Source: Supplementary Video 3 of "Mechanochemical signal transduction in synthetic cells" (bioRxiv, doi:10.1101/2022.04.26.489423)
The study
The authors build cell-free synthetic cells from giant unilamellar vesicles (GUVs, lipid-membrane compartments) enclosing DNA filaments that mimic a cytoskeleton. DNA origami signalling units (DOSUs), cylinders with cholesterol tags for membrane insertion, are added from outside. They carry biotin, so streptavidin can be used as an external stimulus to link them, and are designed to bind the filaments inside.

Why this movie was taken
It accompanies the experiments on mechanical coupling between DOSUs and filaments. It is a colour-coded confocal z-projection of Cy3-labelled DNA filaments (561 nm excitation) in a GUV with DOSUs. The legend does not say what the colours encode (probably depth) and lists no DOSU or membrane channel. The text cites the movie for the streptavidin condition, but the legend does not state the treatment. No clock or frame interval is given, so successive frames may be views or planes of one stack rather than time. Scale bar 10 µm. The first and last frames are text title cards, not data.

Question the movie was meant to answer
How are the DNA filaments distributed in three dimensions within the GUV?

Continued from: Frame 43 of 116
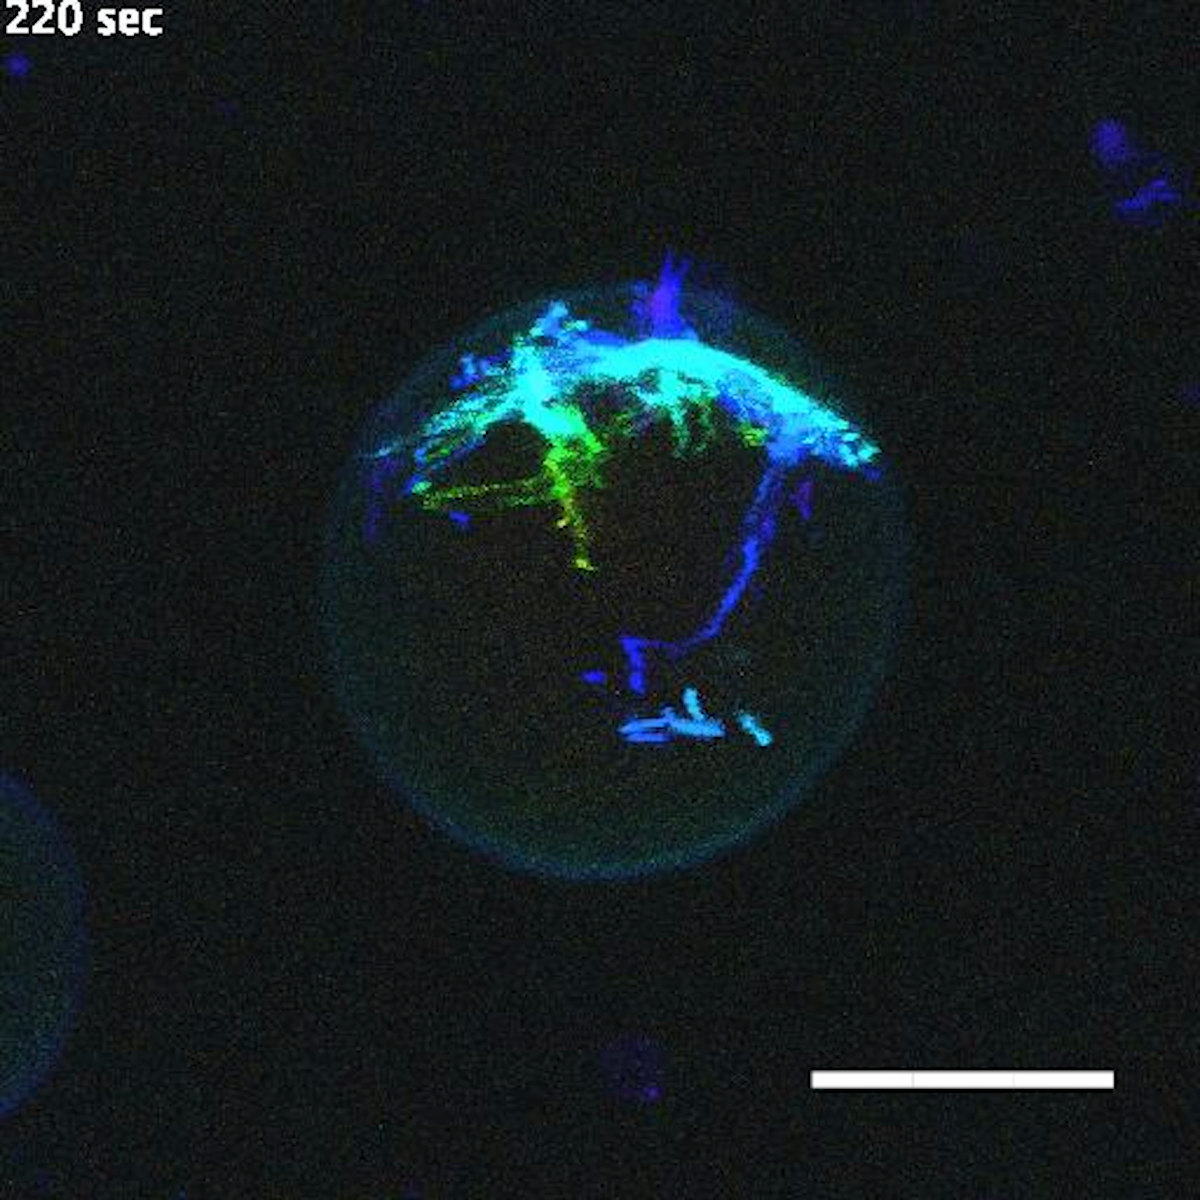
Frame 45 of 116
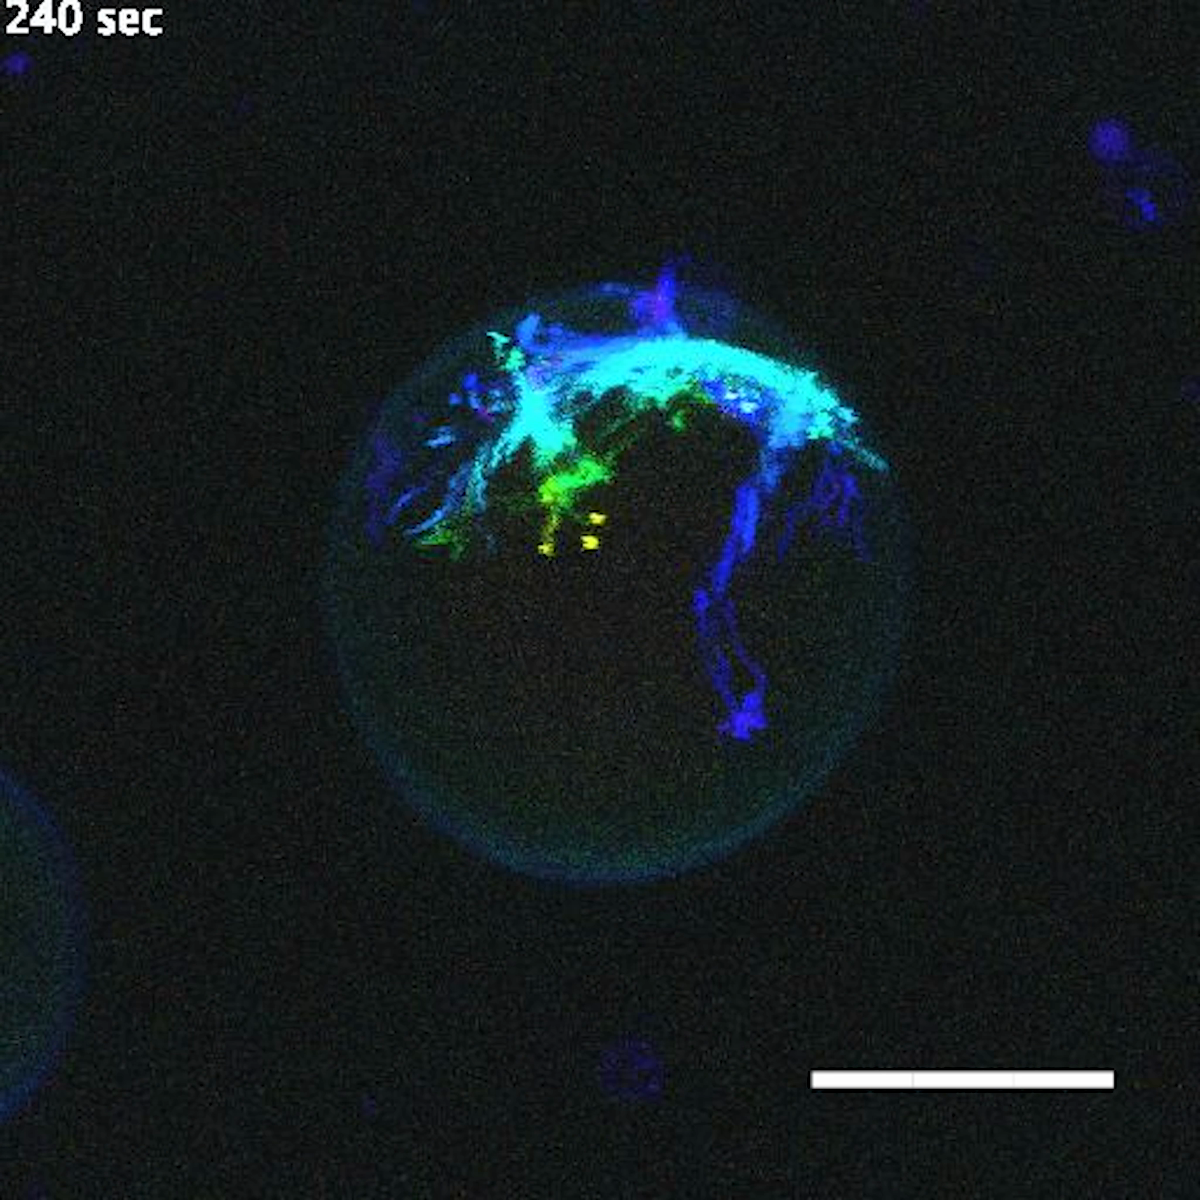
The long cables recover as one continuous structure, so the earlier sharp kink and loose pieces were probably distortions from a tip moving during scanning, not breakage. The pieces are gone, and the foot lies about 3–4 µm back toward the cable side, with a depth code matching the rest of the cable. Two strands part halfway along and rejoin at this compact foot. Such a foot has re-formed after earlier splitting, so the tips may be entangled or cross-linked there while the shafts associate only loosely.

The tuft's branch thickens near its base and loses its sideways strands. Small spots beside its tip have a more extreme depth code, so they probably belong to strands reaching another level. The opposite arm droops into the lumen, while faint strands spread beside the cable base near the membrane. These separate rearrangements again favour independent thermal swings. The mat's middle holds its side, preserving the asymmetry.

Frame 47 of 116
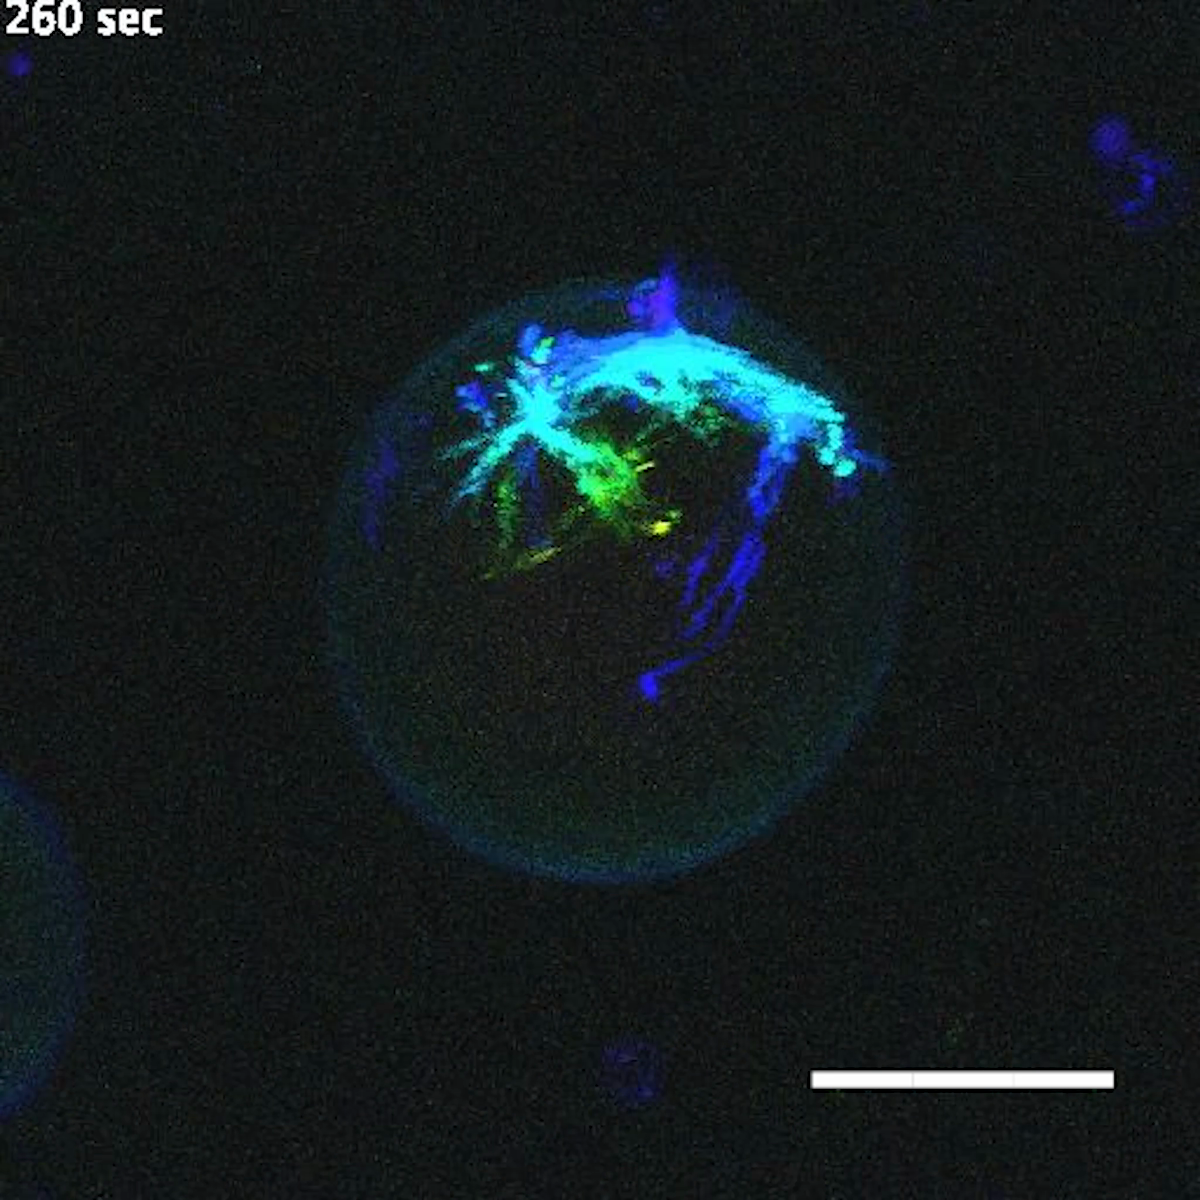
The filament bundles swing about fixed junctions here, as expected if strands are joined at their bases and free at their tips. At the tuft, strands now radiate in a star from a dense node that has hardly moved, so filaments probably cross-link or entangle there. Its lumen-facing branch broadens and swings toward the cables. The spots of extreme depth code give way to one compact spot at its tip, supporting the idea that they belong to this branch.

The cables' foot moves about 3 µm inward, but only one bent strand reaches it, while the others end short. This weakens my suggestion that the tips are joined there, although motion during scanning could hide connections.

The mat's cable-side end curls inward into a beaded tip, with a thin strand still reaching toward the membrane, and the faint strands beside the cable base largely disappear, probably by regrouping. The mat's middle holds its side, so the asymmetry persists without clear further gathering.

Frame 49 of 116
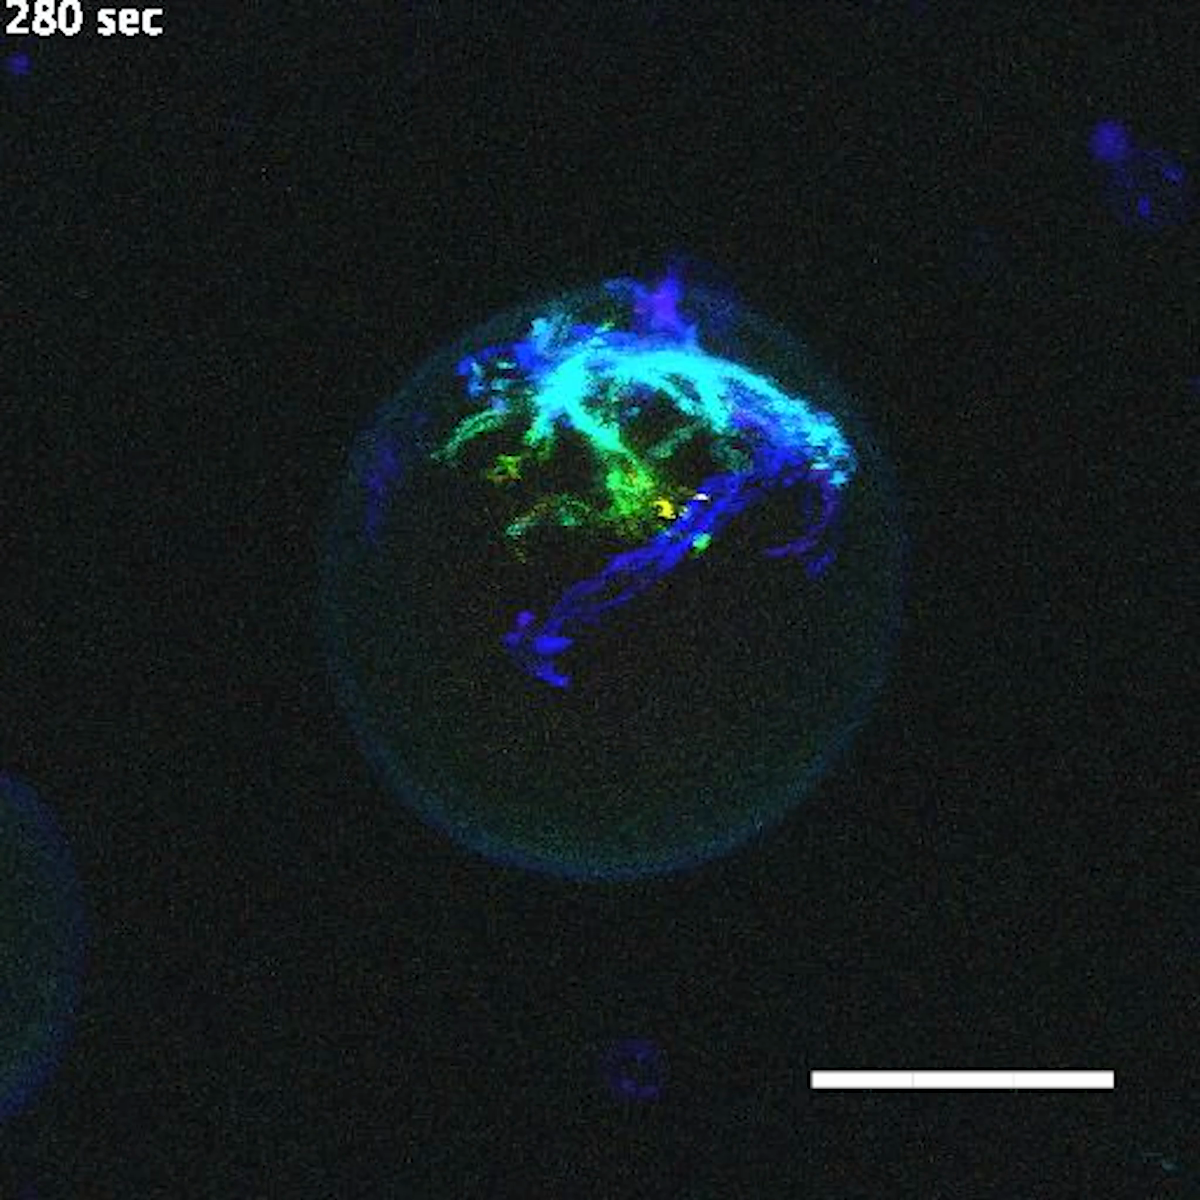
The cables swing across the vesicle's midline, their furthest reach toward the tuft side so far, and now sweep beneath or above the tuft's branch. Their foot moves nearly 4 µm and opens into a hooked cluster. The cables and the branch's tip meet in projection but have very different depth codes, so they probably pass at separate levels without touching. This shows the filaments occupying much of the vesicle's depth even though they favour one side.

Several strands again run continuously to the foot, reviving the idea that their tips are joined. One curled strand stays behind near the membrane, so the cables' base still divides into independently moving parts.

The tuft's node shifts over 1 µm toward the mat and loses its star shape, so it is a movable junction rather than the fixed one I described. Arched strands now separate beneath the mat, suggesting its bundles are only loosely joined. The mat's position and the empty far half persist, so the asymmetry survives this swing.

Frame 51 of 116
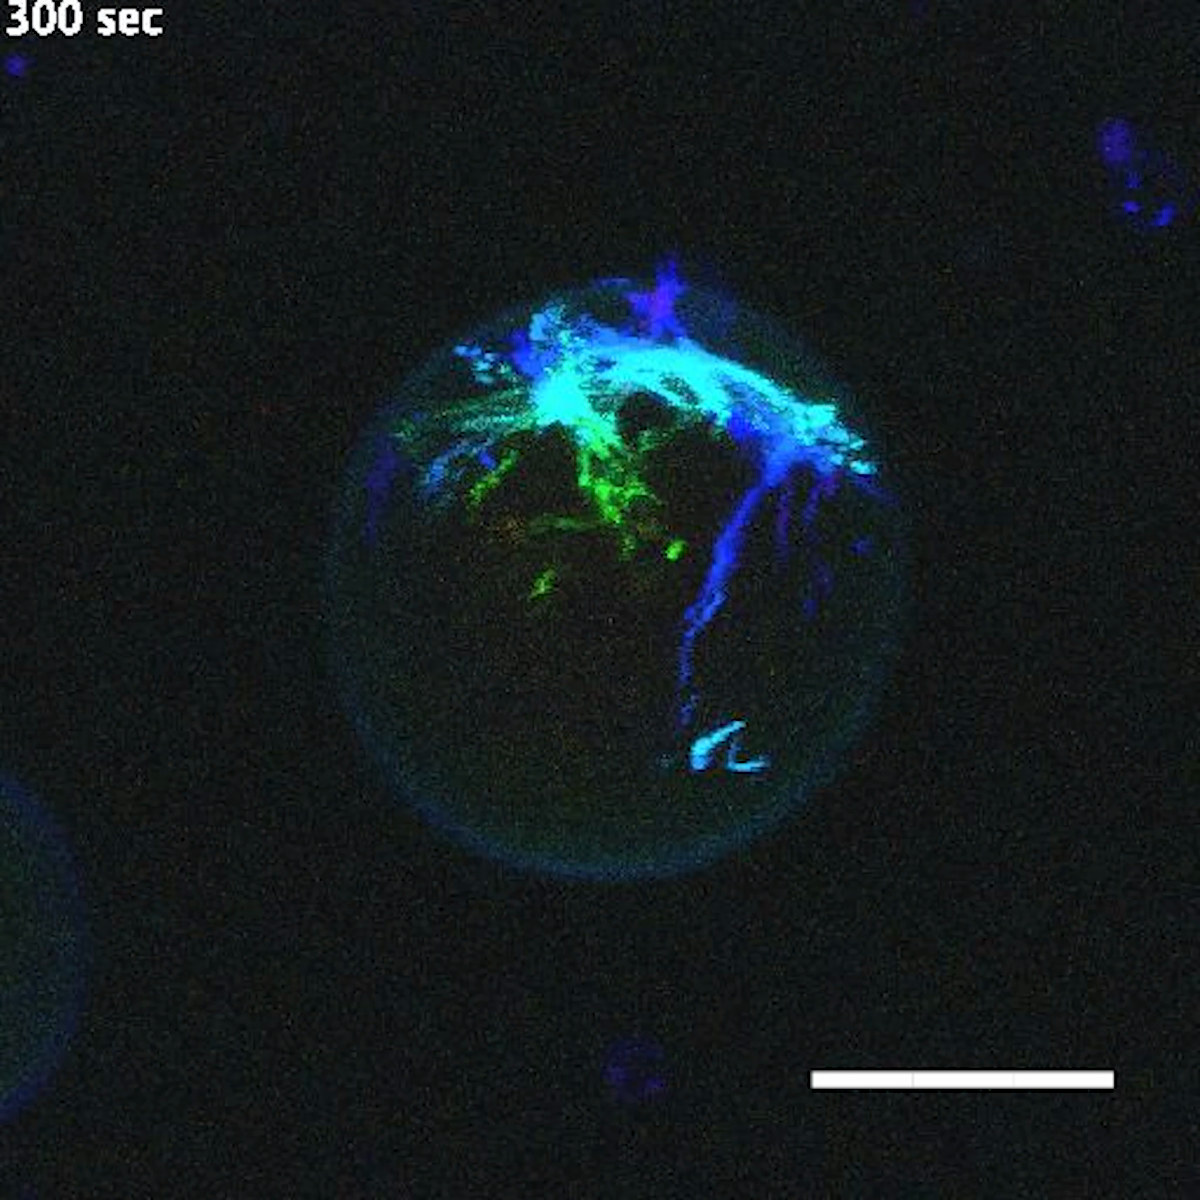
The long cables swing back across the midline as one lever hinged at the mat, covering nearly 7 µm at their foot while staying about 10 µm long. They separate cleanly from the tuft's branch, which stays behind, supporting the earlier reading that the two passed at different levels without binding.

As the foot moves from about 3 to 7 µm from the vesicle's centre, its depth code shifts to match the mat's and the rim's. A tip sliding out along the curved wall would change in this direction, but not so far: the foot reaches the equator's code while still about 3 µm inside the outline, so it has probably lifted off the wall into the lumen. The gap before the foot, and its two hooked pieces, resemble earlier motion effects rather than breakage.

The tuft regains its star shape, with strands fanning toward the membrane from a node that has hardly moved, so this junction loosens and re-forms. Its branch loses the tip of extreme depth. The curled strand gives way to several short streaks near the membrane, and the mat's cable-side end extends about 1 µm outward. The mat holds its side, so the asymmetry persists.

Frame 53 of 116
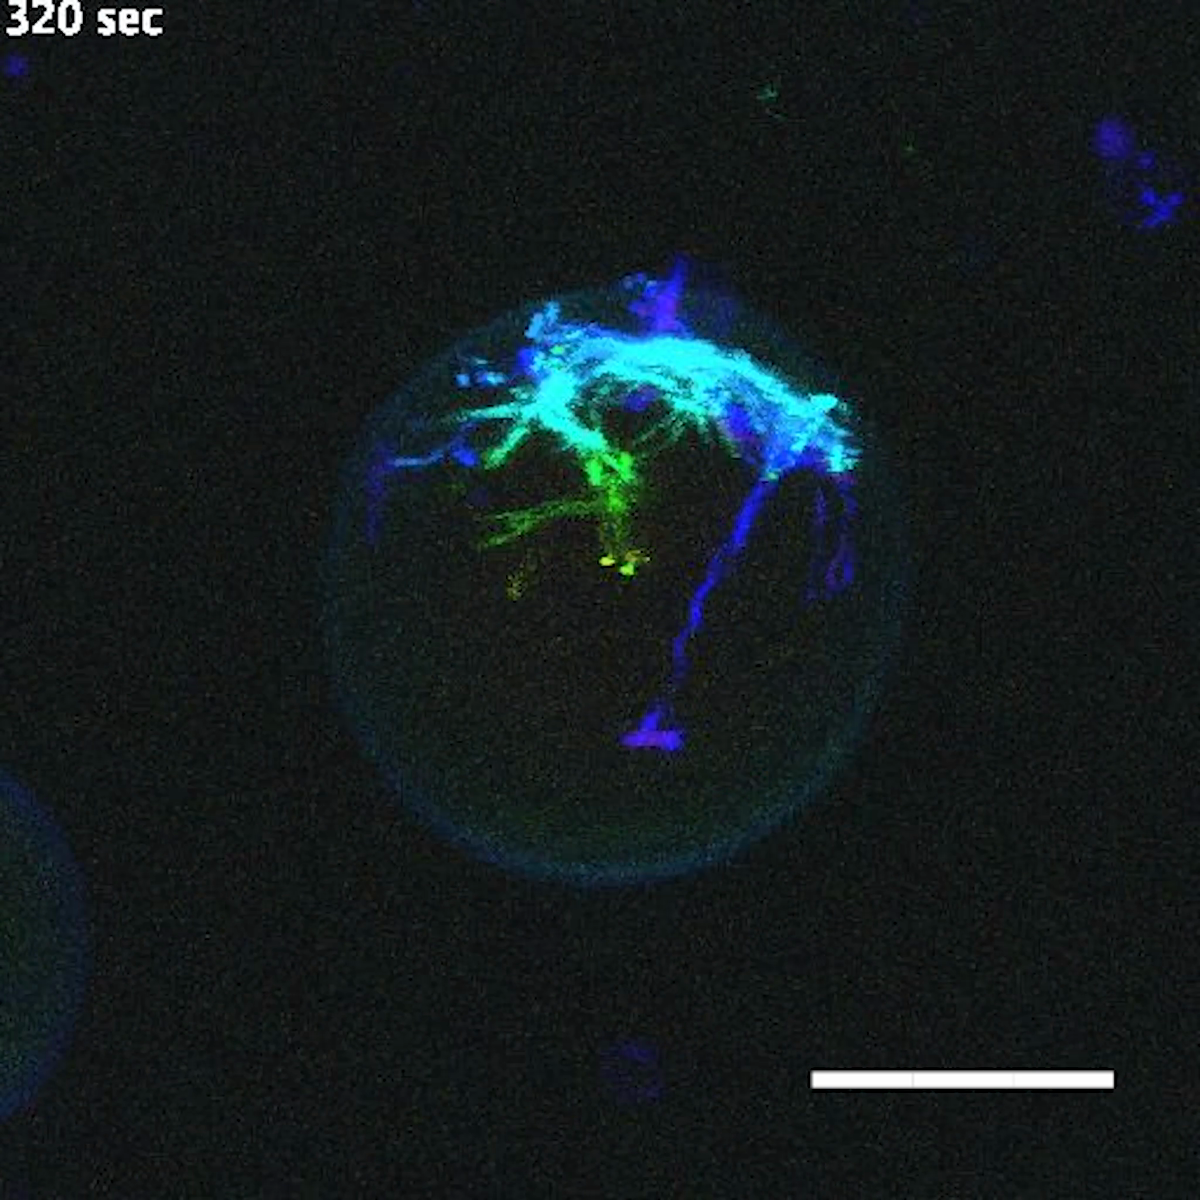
The cables swing about 2 µm back toward the vesicle's centre, and their foot's depth code returns from the mat's level to one extreme, so the tip moves in depth as well as sideways. The wall need not guide it. The foot now has a more extreme code than at 280 s, although it lies further from the vesicle's centre, about 5 µm rather than 3 µm, the opposite of what sliding along the wall predicts. The hooked pieces are replaced by one compact, bar-like foot in line with the shaft, so motion during scanning explains them better than breakage.

The tuft's branch straightens, and its depth code shifts the opposite way toward its tip. With the mat at an intermediate code like the rim's, the cables and branch probably occupy opposite hemispheres, so the network resembles an open cage around one side rather than a flat mat.

The fan at the tuft's node gathers into a few thicker spokes, consistent with reversible sideways association. The short streaks near the membrane become a thin loop, probably flexible strands scanned more completely this time. The mat holds its side, so the asymmetry persists without further gathering.

